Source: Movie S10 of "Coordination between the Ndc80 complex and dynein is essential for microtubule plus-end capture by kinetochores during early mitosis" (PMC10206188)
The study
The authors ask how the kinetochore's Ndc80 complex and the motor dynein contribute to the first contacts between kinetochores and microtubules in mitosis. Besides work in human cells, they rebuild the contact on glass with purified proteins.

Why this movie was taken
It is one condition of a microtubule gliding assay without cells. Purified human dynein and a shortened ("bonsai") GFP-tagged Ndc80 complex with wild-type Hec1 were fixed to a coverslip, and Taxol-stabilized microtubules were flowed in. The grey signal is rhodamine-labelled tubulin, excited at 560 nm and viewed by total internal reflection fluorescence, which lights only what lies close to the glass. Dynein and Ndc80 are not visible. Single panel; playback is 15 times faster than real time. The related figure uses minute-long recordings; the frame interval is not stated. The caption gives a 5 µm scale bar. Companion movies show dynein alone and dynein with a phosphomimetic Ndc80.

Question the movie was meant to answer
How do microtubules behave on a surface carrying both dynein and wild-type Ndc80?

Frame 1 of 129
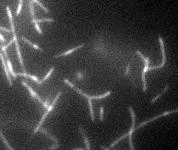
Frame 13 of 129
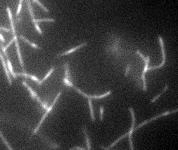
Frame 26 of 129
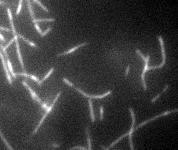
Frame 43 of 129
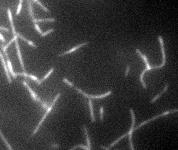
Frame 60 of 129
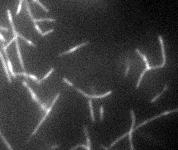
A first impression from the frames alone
A blurred microtubule lingers near the hooked group all movie and ends up at its upper arm, possibly a free end being reeled in. Seen: a defocused tubulin patch lies midway between the isolated filament and the hooked group at frame 1. It wanders toward the hooked group by about frame 22 and fades by frames 43-52. Blurred tubulin reappears closer at frames 59-60, stays beside the upper arm from about frame 78, and at frame 125 sharpens into a curved strand continuous with that arm. At frame 129 it has pivoted and blurred again. The notes treat only the later part. Established: a free micron-scale microtubule should diffuse away within seconds, so staying local implies a tether or crowding. Inference: if this is one object, it may be a long overhang of the upper-arm microtubule whose free length shortens as surface dynein draws it onto the glass. Stepwise capture by Ndc80, or two unrelated microtubules visiting in turn, could look the same. The dark interval leaves identity unproven.

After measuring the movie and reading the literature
Blurred microtubule wanders, lingers and briefly touches down
On glass coated with dynein and wild-type Ndc80, blurred microtubule light wanders near one stuck cluster, vanishes for several seconds, returns nearer and lies against one arm for two exposures, but there is too little movement on the glass to show that it is being reeled in.

What cannot be settled comes first: whether one or two microtubules are involved, whether the strand truly touches the arm, and whether dynein or Ndc80 acts on it. Neither protein is visible, height is not measured, and this is one event.

What is seen: the movie is 31 exposures, 2 s apart. Blurred tubulin is detectable in 24 of 31. It starts 6 um from the upper-arm tip, comes within about 3 um in 8 s, stops approaching and fades to nothing at 20-24 s. It returns about 1 um from where it was lost, fades again around 30-34 s, and is present in all 13 exposures from 36 s, 1.2-2.4 um from the tip. In 2 of those 13, a strand runs continuously from the arm; at 60 s the gap reopens and the patch has swung.

Reeling predicts a shrinking free end and equal movement on the glass. Across the 13 late exposures distance has no trend (p=0.58). If the first patch were the same overhang, about 3.5 um should have been taken up. The hook end advances 0.35 um in a minute, the lower arm does not extend, and the upper-arm tip does not retract. This budget assumes little of the strand is hidden and that a bundle conceals no overlap.

Some measurements point the other way. In the last eight exposures distance falls (p=0.043), though this depends on the reference point and reverses when measured from the junction. The arm region brightens from about 119 to 141 grey, as laying down filament would do; overlying blur would do it too. A pull of under 1 um after contact therefore remains possible, at about 10%.

Lingering does not prove a tether. In the companion film with phosphomimetic Ndc80, a blurred filament roams among surface microtubules for about 30 s, 1 of 2 other gliding fields; dynein alone was too crowded to judge. It moves more than our late patch, so a loose tether here is plausible but inferred. Both landing crops show blur that later sharpens.

The paper classifies such landings as lateral or end-on, many of them immobile, and reports slow gliding with wild-type Ndc80; Fig 6B already contains the late smear undiscussed. S5 and S6 add nothing on this event. Pivoting as a search mode is known in yeast.

Best reading: ordinary search with partial, reversible landing, about 75%; whole-movie reeling about 5%. What is left as new is one detailed hover, so interest is low.

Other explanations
1. One overhang reeled in over the whole movie: about 5%. For: overall distance falls; strand joins the arm. Against: length budget about tenfold short, gap, no late trend over 13 exposures, blur returns.
2. Free first, then a short (under 1 um) dynein pull after contact: about 10%. For: e23-e30 decline and brighter arm. Against: sensitive to reference point, post hoc, reversal from the junction, hook advance 0.09 um.
3. Stepwise Ndc80 capture: about 5%. No stepwise growth of surface-bound length was seen, but no dedicated step test was run and Ndc80 is invisible.
4. One microtubule held at its middle with both ends swinging: under 5%. Haze on the opposite side of the junction at e18; signals do not covary over e11-e30 (Spearman -0.11, p=0.65).
5. Artefact as the whole explanation: under 5%. Neighbours stay sharp, drift is 0.6 px.
Within the favoured reading, one microtubule throughout versus two visiting in turn is undecided.

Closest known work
Nearest opened: PMC10206188, same movie and assay; reports end-on and lateral landing and slow gliding. What is left as new is only the description of one prolonged hover with brief, reversible contact.
PMC3983083 (opened, passages): pivoting astral microtubules search for dynein anchors in budding yeast; same search idea, but in cells about the spindle pole.
PMC3424228 (opened, passages): gliding theory with thermal motion, treated in plane; no landing.
PMC4863148, PMC6533735 (abstracts only): pivoting microtubules in fission-yeast kinetochore capture and spindle assembly.
PMC12056559 (abstract only): simulated pinned filament fluctuating, rotating or beating.
Searches in checks gave no report of overhang reeling on dynein plus Ndc80.

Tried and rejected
Seesaw test: no correlation. Whole-field blur count: contaminated by moving sharp filaments, not used. Wide-region S11 tracking jumped between objects; redone locally, but late points may still switch objects. My earlier eye estimate of a 2-um strand was replaced by the measured profile. Late-window and reference-point sensitivity tests gave mixed signs and are reported.

